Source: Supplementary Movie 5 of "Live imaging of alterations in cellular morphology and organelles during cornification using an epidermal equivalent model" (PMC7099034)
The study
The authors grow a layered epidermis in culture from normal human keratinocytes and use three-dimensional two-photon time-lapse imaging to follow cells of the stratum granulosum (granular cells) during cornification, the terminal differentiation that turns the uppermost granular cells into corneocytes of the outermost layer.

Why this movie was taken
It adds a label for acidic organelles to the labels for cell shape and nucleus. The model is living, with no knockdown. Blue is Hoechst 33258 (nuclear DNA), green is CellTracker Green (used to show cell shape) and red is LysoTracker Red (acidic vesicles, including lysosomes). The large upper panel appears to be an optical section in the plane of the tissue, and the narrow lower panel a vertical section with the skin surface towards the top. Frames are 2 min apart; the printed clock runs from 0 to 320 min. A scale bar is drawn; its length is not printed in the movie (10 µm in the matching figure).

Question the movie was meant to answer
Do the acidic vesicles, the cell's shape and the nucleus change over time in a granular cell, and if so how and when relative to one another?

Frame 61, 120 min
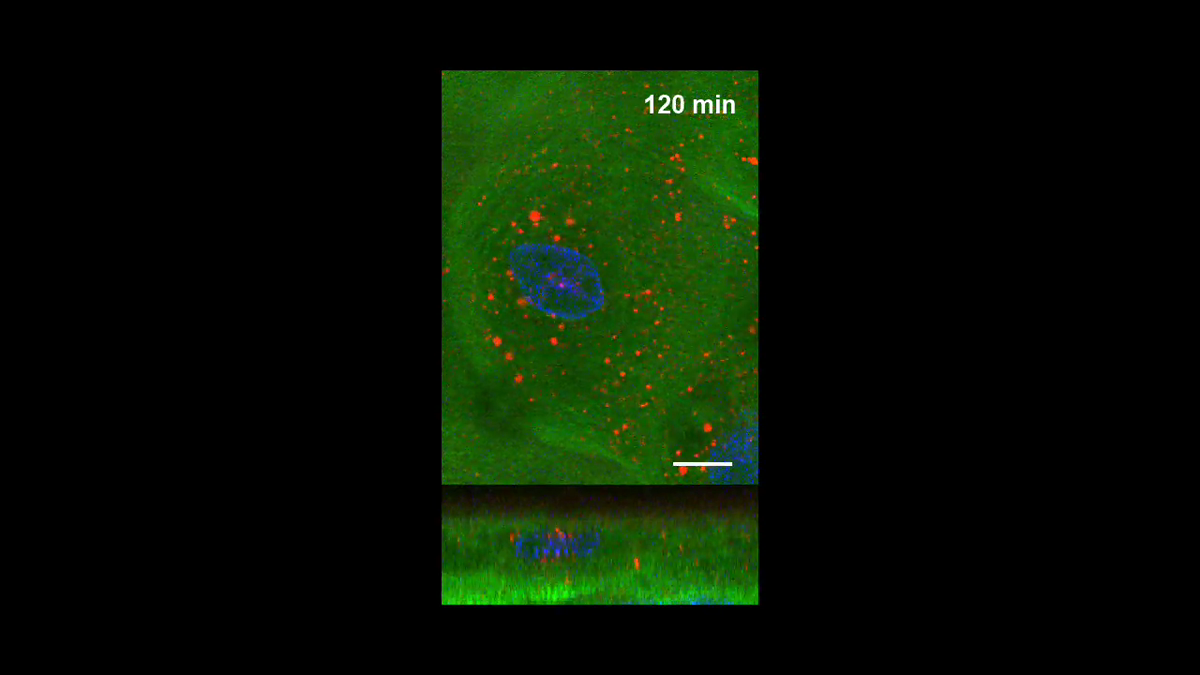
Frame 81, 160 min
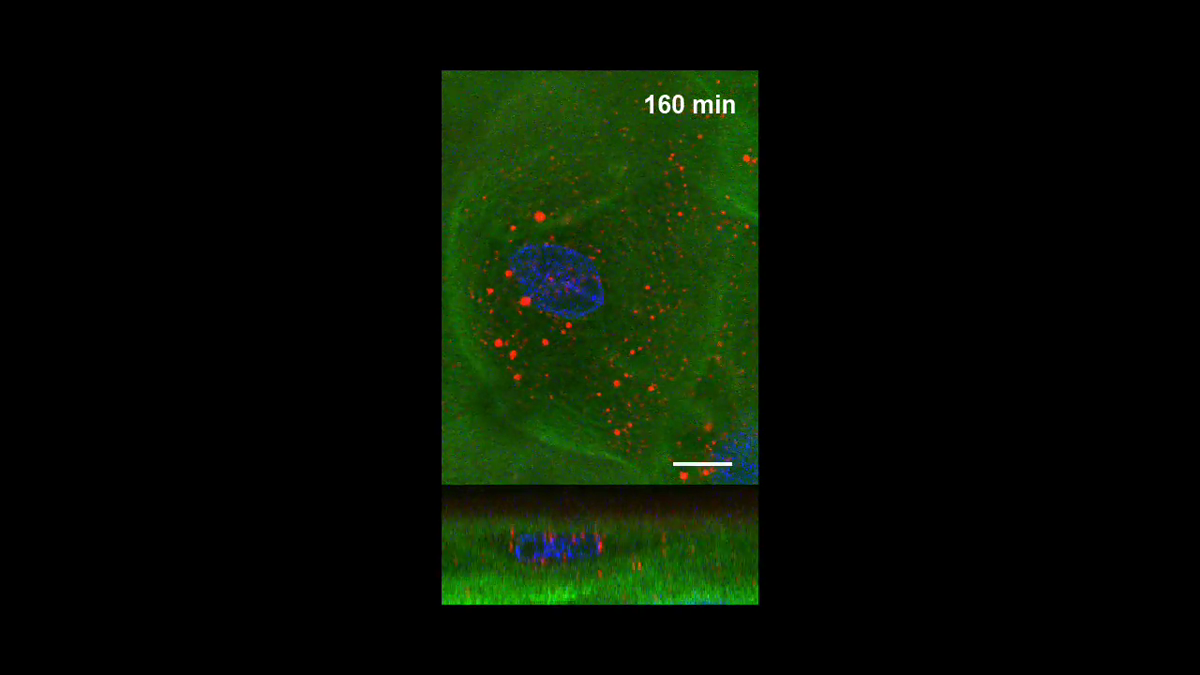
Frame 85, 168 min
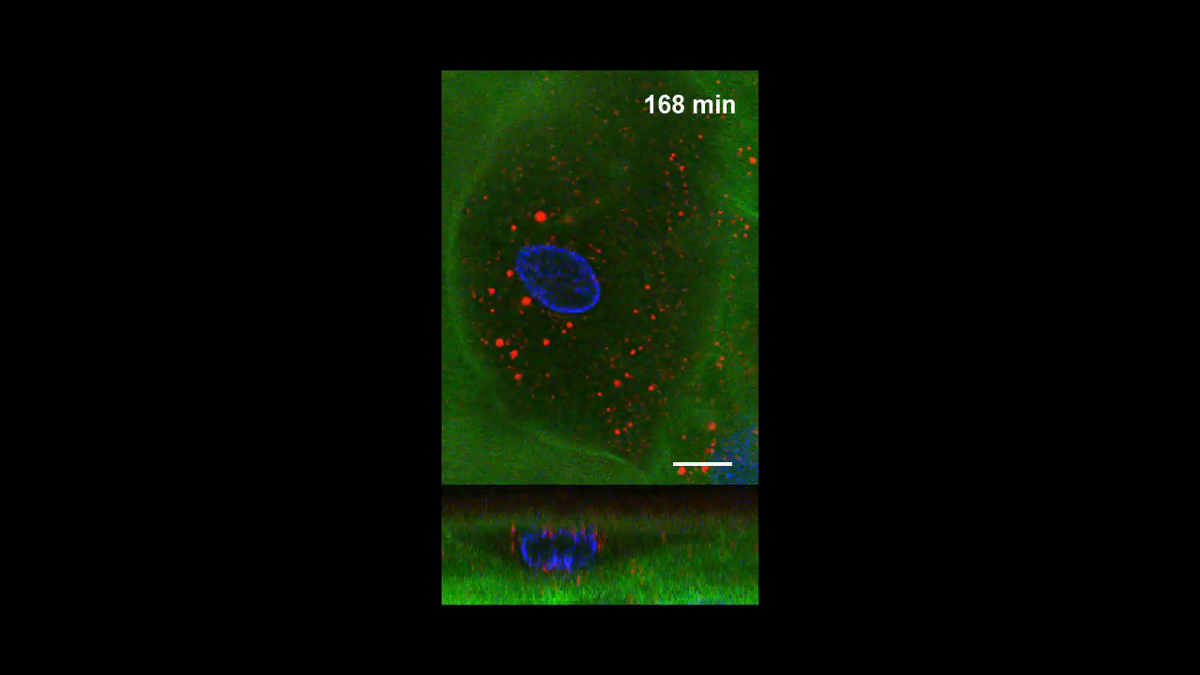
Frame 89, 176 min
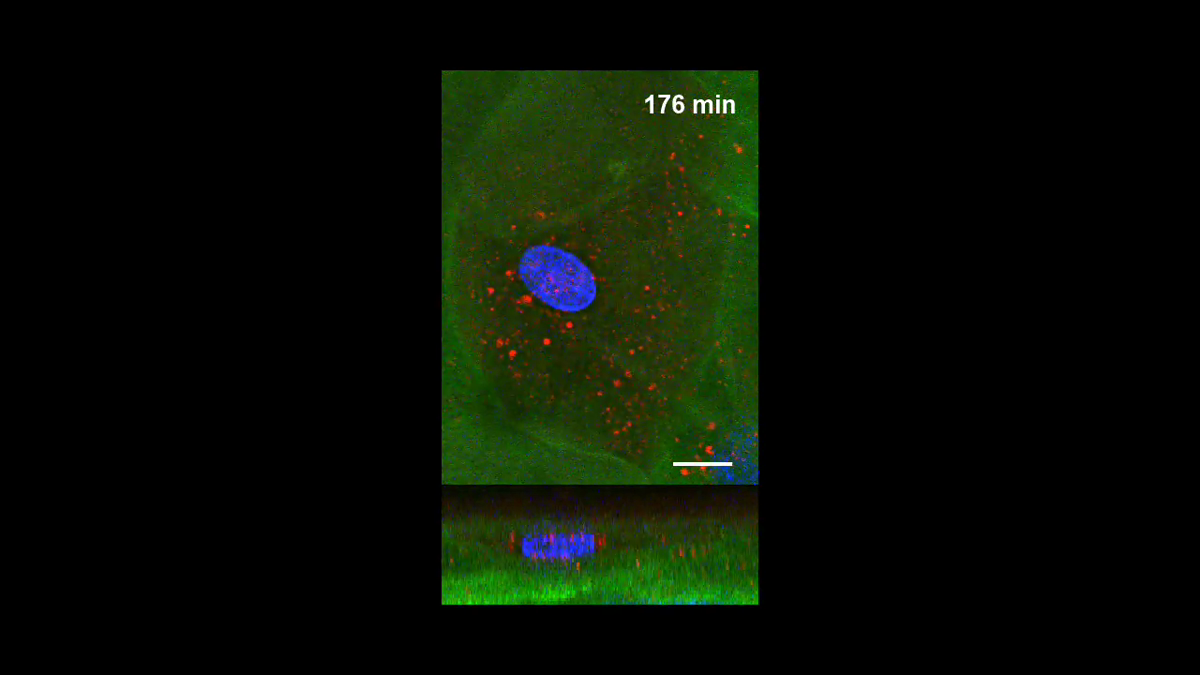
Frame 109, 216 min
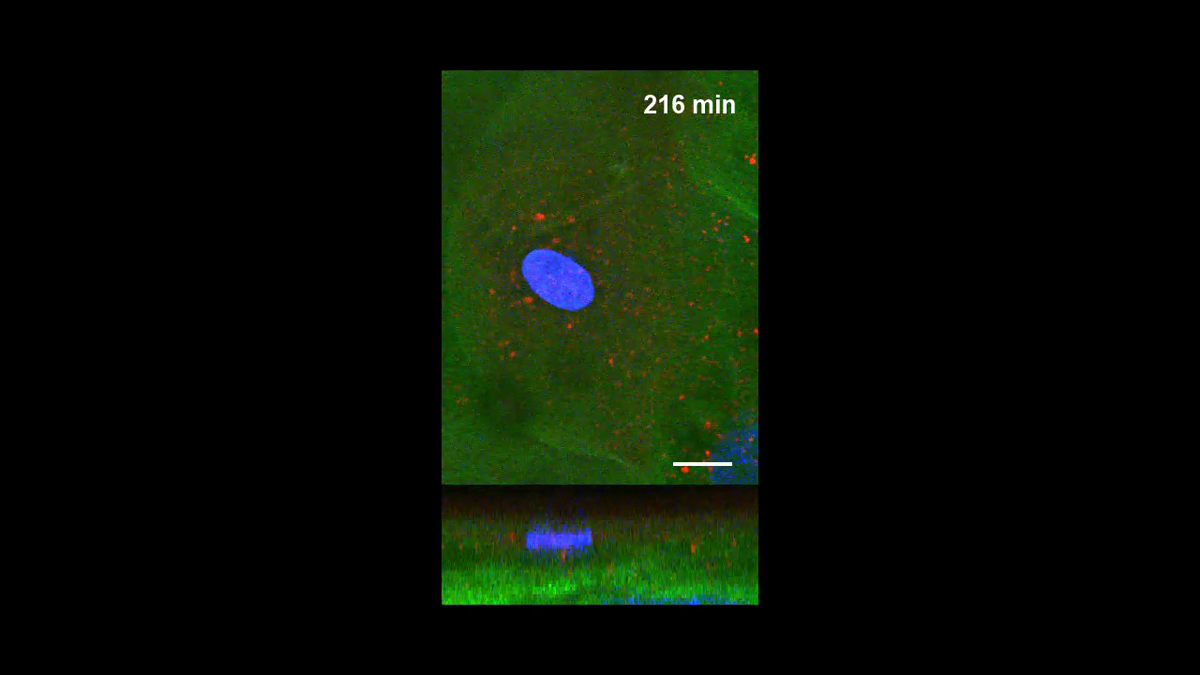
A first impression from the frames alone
The nucleus unfolds and deepens for minutes before it collapses. Frames: as CellTracker falls, the nucleus loses its pointed end and internal strand and narrows in plane. It becomes much deeper by 168-172 min, then flattens by 176-180 min. The CellTracker-poor lens around it is fullest at the same time. Inference: a brief swelling or release of cytoskeletal compression comes before water loss, so flattening is not one continuous squeeze. The change is confined to this cell and spans several frames, so a single focal step does not explain it. The cause is not shown.

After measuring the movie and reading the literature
Skin-cell nucleus deepens before it collapses
Just before a top living skin cell flattens into a dead surface scale, its nucleus becomes narrower and thicker for several minutes; this happened in all four nuclei measured, but it is a headline result of the paper the movie comes from.

Granular keratinocytes at the top of the living epidermis die by cornification and end as thin plates. The first reader saw one such nucleus deepen before it flattened. It did. Nuclear depth in the vertical section averaged 24 pixels for 150 minutes, rose from about 164 min, peaked at 41 at 170 and was about 21 by 180, at all thresholds. The in-plane outline shrank by about a fifth. The CellTracker-poor cytoplasm was darkest at the same minute. The tissue surface moved no more than 2 pixels between 160 and 172 min, so stage drift or a focus step is not the cause. The loss of the pointed end and inner line is by eye, in one nucleus.

Across three movies, 4 of 4 flattening nuclei deepened first. The strength differs: Movie 2's full peak is one 3-minute frame, the Movie 11 knockdown has a noisy baseline, and the Movie 11 control gains only about six pixels. Of two deeper nuclei that did not flatten, one never passed its baseline range and one did so in a single frame, with slow drift.

The explanation is only partly supported. Flattening is indeed not one continuous squeeze. Swelling and release of compression are both untested, because full stacks, lamina or actin markers and perturbations are missing. Area times depth, a crude stand-in for volume, was above baseline at every setting in 2 of 4 nuclei and spanned no change in the other 2. Neither swelling nor pure rounding is therefore shown as a rule, and the dark lens could reflect water entry or dye loss.

As an observation this is not new. The abstract says granular cells 'first temporarily expanded in thickness just before flattening', and the Results say the nuclei expanded in z and shrank in xy. Figure 2d shows this very cell, with onset at 154, maximum at 170 and flattening at 180 min. The authors timed 22 cells, plotted 28 control and 22 knockdown cells, drew the deepened nucleus in their scheme and proposed actin collapse.

Other papers bear on mechanism: isolated mouse granular cells gain bulk water, with little thickness change; rat keratinocyte nuclei shrink in an actomyosin-dependent way; calcium rises just before the shape change in mouse skin. What I did not find in print is a nuclear volume through the deepening phase, and these movies cannot supply it. The finding is real and already the source paper's main result.

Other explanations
1) Osmotic swelling. For: the lens enlarges as CellTracker falls; ratio above 1 at every setting in 2 of 4 nuclei; PMC9102150 reports rising bulk water in early corneoptosis and suggests aquaporin influx. Against: ratio spans 1 in 2 of 4 nuclei; area shrinks; lower dye signal could be dye loss. Likelihood that the cell swells with water: 0.5; that swelling is the main cause of nuclear deepening: 0.35.
2) Release of cytoskeletal compression, so the nucleus rounds. For: depth rises while area falls; authors propose actin collapse. Against: it does not by itself predict ratios of 1.3 in this cell; no actin, lamin or tension readout. Likelihood as main cause: 0.4. Mixtures of 1 and 2 are plausible.
3) Focus step, refractive index or slice misplacement. Against: steady tissue edge, gradual course over several frames, repetition in three movies, control nuclei. A contribution from refractive index inside the diluted cell is not excluded. Likelihood as the whole effect: 0.03.
4) Brightness-driven threshold bias. Against: Hoechst keeps brightening after 172 min while profile depth falls. Likelihood: 0.03.

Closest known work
PMC7099034 (source, opened): nearest; same cell, same times, same description. Left as new: only whether the nucleus gains volume or mainly rounds, which these movies do not decide. PMC9102150 (opened): bulk water rises early in death of isolated mouse SG1 cells; differs, as little change in depth and thickness was seen (n = 7). PMC8184862 (opened): rapid nuclear volume loss in rat keratinocytes (mean 68.5% with H2B), needing actomyosin; passages read report no preceding deepening. PMC5919969 (opened): in mouse skin in vivo a calcium rise precedes the cornification shape change; passages read report no expansion phase.

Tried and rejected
My clipped Otsu mask of the vertical section kept reading 37-50 px after collapse, inflated by glow from the brighter nucleus, giving a false lasting gain; replaced by profile width. Late in-plane areas include leaked DNA (solidity 0.74-0.93) and were not used. My first area x depth figures (+38, +12, +15, -5%) used hand-picked baselines; a check replaces them with ranges. The Movie 11 control at the 30% level gives an outlier of 35 px at 24 min (ratio 1.66; 1.26 after a median), probably noise. Movie 2's peak drops from 41 to 33 with a 3-frame median. Movie 2 keeps central internal signal at 48 min, against general fold loss.

